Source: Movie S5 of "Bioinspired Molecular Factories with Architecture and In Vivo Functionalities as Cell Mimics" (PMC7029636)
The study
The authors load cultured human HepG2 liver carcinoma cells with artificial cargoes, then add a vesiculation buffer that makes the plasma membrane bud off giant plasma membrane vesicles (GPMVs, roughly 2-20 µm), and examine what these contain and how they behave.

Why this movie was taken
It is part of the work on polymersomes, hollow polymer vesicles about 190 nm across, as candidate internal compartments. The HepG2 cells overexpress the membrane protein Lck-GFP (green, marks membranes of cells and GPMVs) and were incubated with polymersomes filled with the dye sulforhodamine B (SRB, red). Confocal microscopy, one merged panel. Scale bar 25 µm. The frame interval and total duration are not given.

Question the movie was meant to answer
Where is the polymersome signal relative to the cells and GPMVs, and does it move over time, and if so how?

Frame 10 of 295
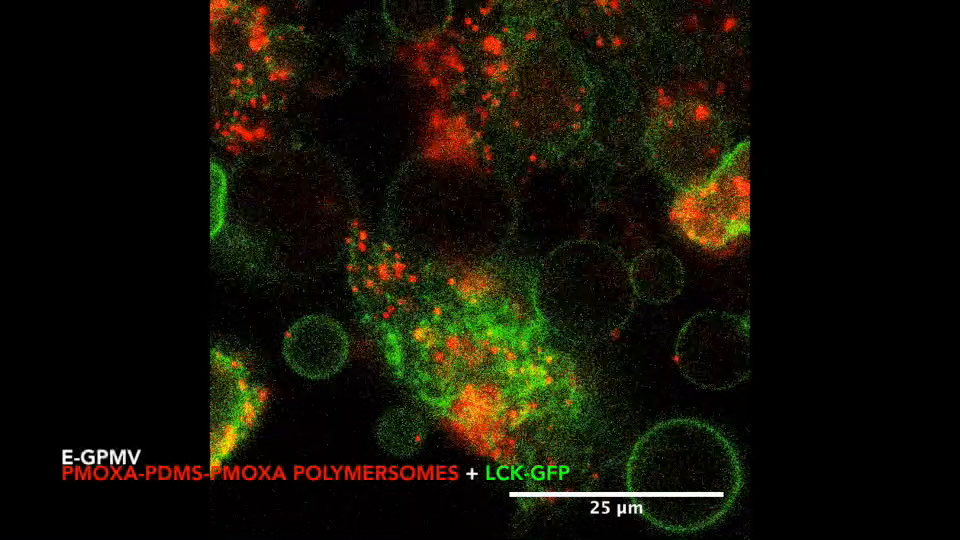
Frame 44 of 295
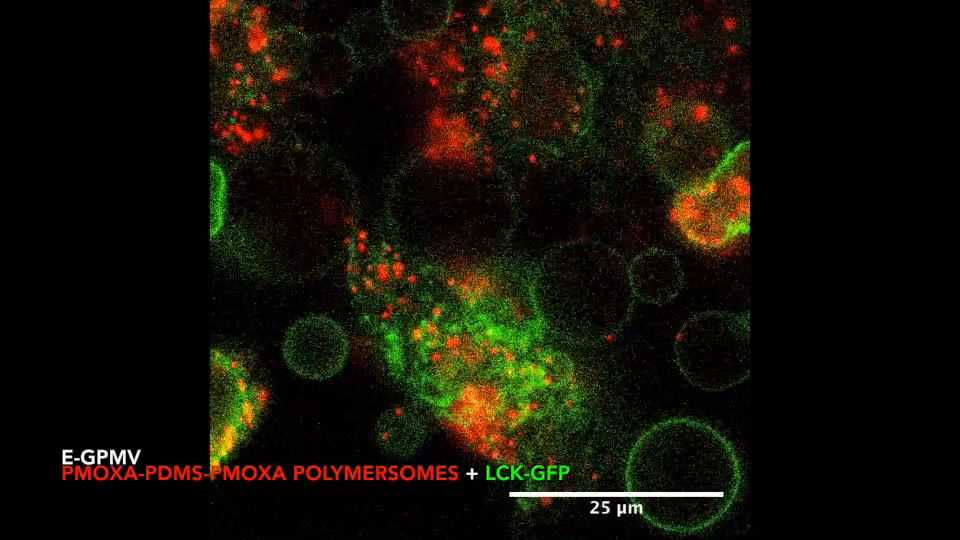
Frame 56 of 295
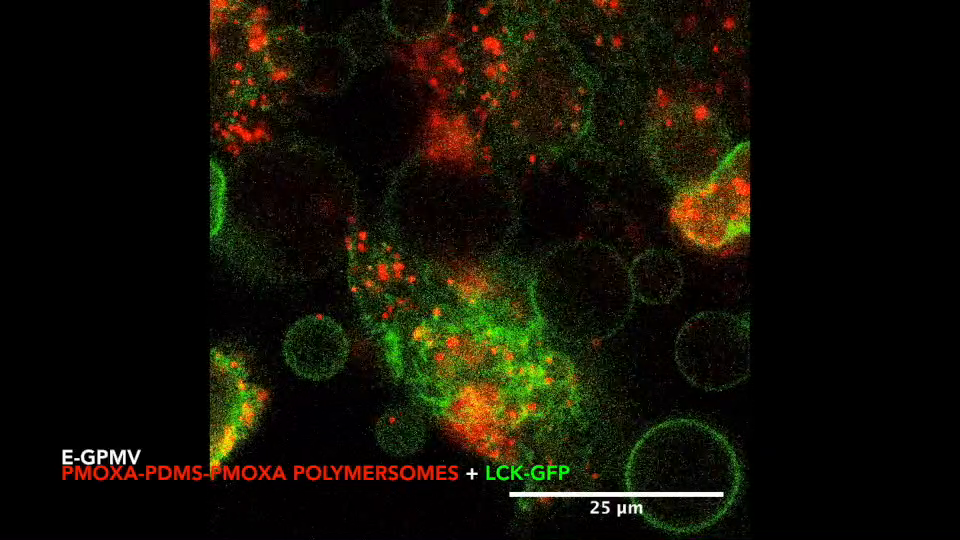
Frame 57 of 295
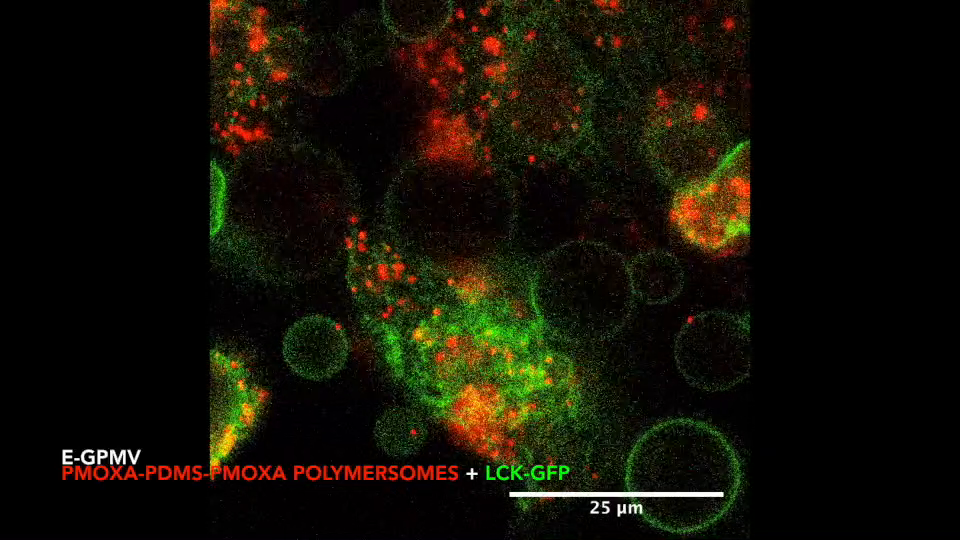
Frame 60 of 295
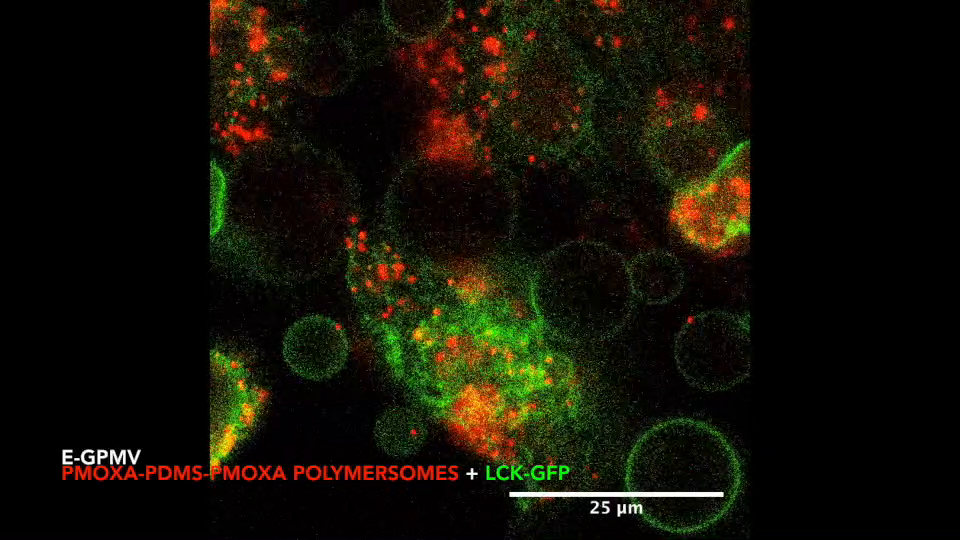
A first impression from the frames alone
Polymersome cargo wanders along the GPMV membrane instead of filling the lumen. Seen: SRB spots travel along rims, reverse and fade. One covers about 8 µm of rim on the roughly 9 µm GPMV (frames 109-143). On the roughly 7.5 µm GPMV the spot is broad and dim near the centre (about frames 269-286) and compact again at the rim (288-293). My summary counted more than 100 detections on three vesicles; only eight lay over 0.7 µm inside the rim, and seven of those were blurred. Inference: a lumenal particle in the focal plane would be sharp anywhere in the disc, so the lack of sharp interior spots points to weak, mobile membrane attachment. This matters because PMOXA is usually chosen as a hydrophilic, low-adhesion surface, and a bound compartment is not a free organelle mimic.

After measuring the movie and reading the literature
Polymersomes slide along vesicle membranes; side uncertain
Fluorescent polymer particles slide along the membrane of cell-derived vesicles and rarely show up sharply inside (1 of 72 sharp sightings on three vesicles), as the source paper already says, and which face of the membrane they sit on remains untested.

Which side of the membrane the particles sit on, and how tightly they bind, could not be tested decisively here: that needs an external quencher or polymersomes added to empty vesicles, and 3D tracking. What can be tested is whether they fill the vesicle, and they do not.

GPMVs bud from HepG2 cells that took up dye-filled polymersomes. A free cargo should be sharp anywhere in the focal disc; a bound one mainly at the rim. The video holds 69 distinct images. On vesicles 7.0, 9.1 and 11.95 um across, sharp spots lay over 0.7 um inside the rim in 1 of 72 sightings (1/21, 0/24, 0/27), against 64-78% for a filled disc. These are repeated views of few particles. One spot covered about 8 um of rim in frames 109-143. On the 7 um vesicle a spot was blurred near the centre in frames 267-284 with similar summed red, as expected out of focus on a cap. A fourth vesicle, apparently cut near its pole, has sharp spots across its face in 61 of 69 images, so interior spots can be detected.

All three other polymersome movies opened agree: 3 of 63 spots deep inside on four vesicles in "Movie 4", tracks mostly along the rim, spots mostly at the edge of a GFP-filled vesicle. By eye, liposomes occur inside in both liposome movies.

The paper already says that polymersomes, unlike PEG liposomes, "moved along the membrane", perhaps through slight interaction with the inner interface. Fig S12A appears to show this field; Fig S15 shows tracks. The finding is not new. Weak binding is inferred, not measured.

The inner face is the paper's assumption. Simulation puts a 190 nm particle inside at about -0.1 um and outside at +0.1 um from the green ring. Channel-shift-corrected offsets are +0.10, +0.10 and +0.12 um, the first including zero, and +0.11 um in "Movie 8". Against this, the uncorrected "Movie 8" median is zero, "Movie 4" medians are -0.05 to +0.04 um, the local-rim fit is near zero on two of three vesicles, Fig 5B shows spots at or just inside the outline, and a focus difference between channels would bias the value outward. Free particles exist outside, but cells were washed five times.

I put membrane association at about 92% and outer-face attachment of many spots at about one in three.

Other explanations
1. Free lumenal diffusion with chance rim sightings: predicts 64-78% interior, 1 of 72 seen. About 2%.

2. Bound to the INNER face (the paper's reading), about 60%. For: five washes before vesiculation; authors' z-stacks; Fig 5B, a frame like the start of "Movie 8", where both spots appear at or just inside the transmitted-light outline. Against: simulation predicts -0.08 to -0.17 um for a 190 nm inner particle with aligned channels, and -0.09 to +0.02 um if red focus is 0.3 um off; shift-corrected values are about +0.10 to +0.12 um.

3. Bound to the OUTER face, about 33%. For: simulation predicts +0.06 to +0.11 um with aligned channels, as found after shift correction in the main movie and in "Movie 8" (+0.11 [0.04, 0.19]); red spots free in the medium in "Movie 4" and "Movie 8". Against: "Movie 8" uncorrected median is -0.002 um, 49% outward; "Movie 4" uncorrected medians are only +0.03, +0.00, +0.04, -0.05; local-rim values near zero on two of three main vesicles; rim angles are unevenly covered, so shift and offset trade against each other.

4. Embedded in or caught between membranes: not testable here. About 5%.

5. Settling or crowding to the wall: settling acts along z and does not predict sliding on an equatorial rim; crowding not tested. Low.

6. Green bleed-through: rejected, spots are compact, red and mobile.

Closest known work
PMC7029636 (source, opened) is the nearest. Same: polymersomes moving along GPMV membranes in the same movies, with the same slight-interaction reading. Left as new: only a count of interior sightings and a radial offset that does not clearly favour the assumed inner face.

PMC5579168 (passages opened): lipid and receptor diffusion in PFA/DTT GPMV membranes; no particles.

Abstract openings only: PMC5859287, HRP polymersome organelles, no GPMV location seen; PMC7615485, poly(2-oxazoline) polymersome antifouling; PMC11267425, oil droplets more often on the outer leaflet of GUVs, a different object.

Five searches listed no other paper on polymersomes sliding on GPMV membranes.

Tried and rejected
First script failed on a missing module; two views had a bad crop. The 12.9 um vesicle was dropped because the scale bar crosses it and gives false interior spots. The static red patch beside the 7 um vesicle was excluded as background. Counting free spots in the main movie's medium failed because the boxes held cell material. No diffusion coefficient was derived: the frame interval is not given. Single-image offsets in "Movie 8" were not trusted, because opposite signs at top and bottom show a channel shift of about 0.34 um. The outer-face claim was lowered after the uncorrected medians and Fig 5B were weighed.

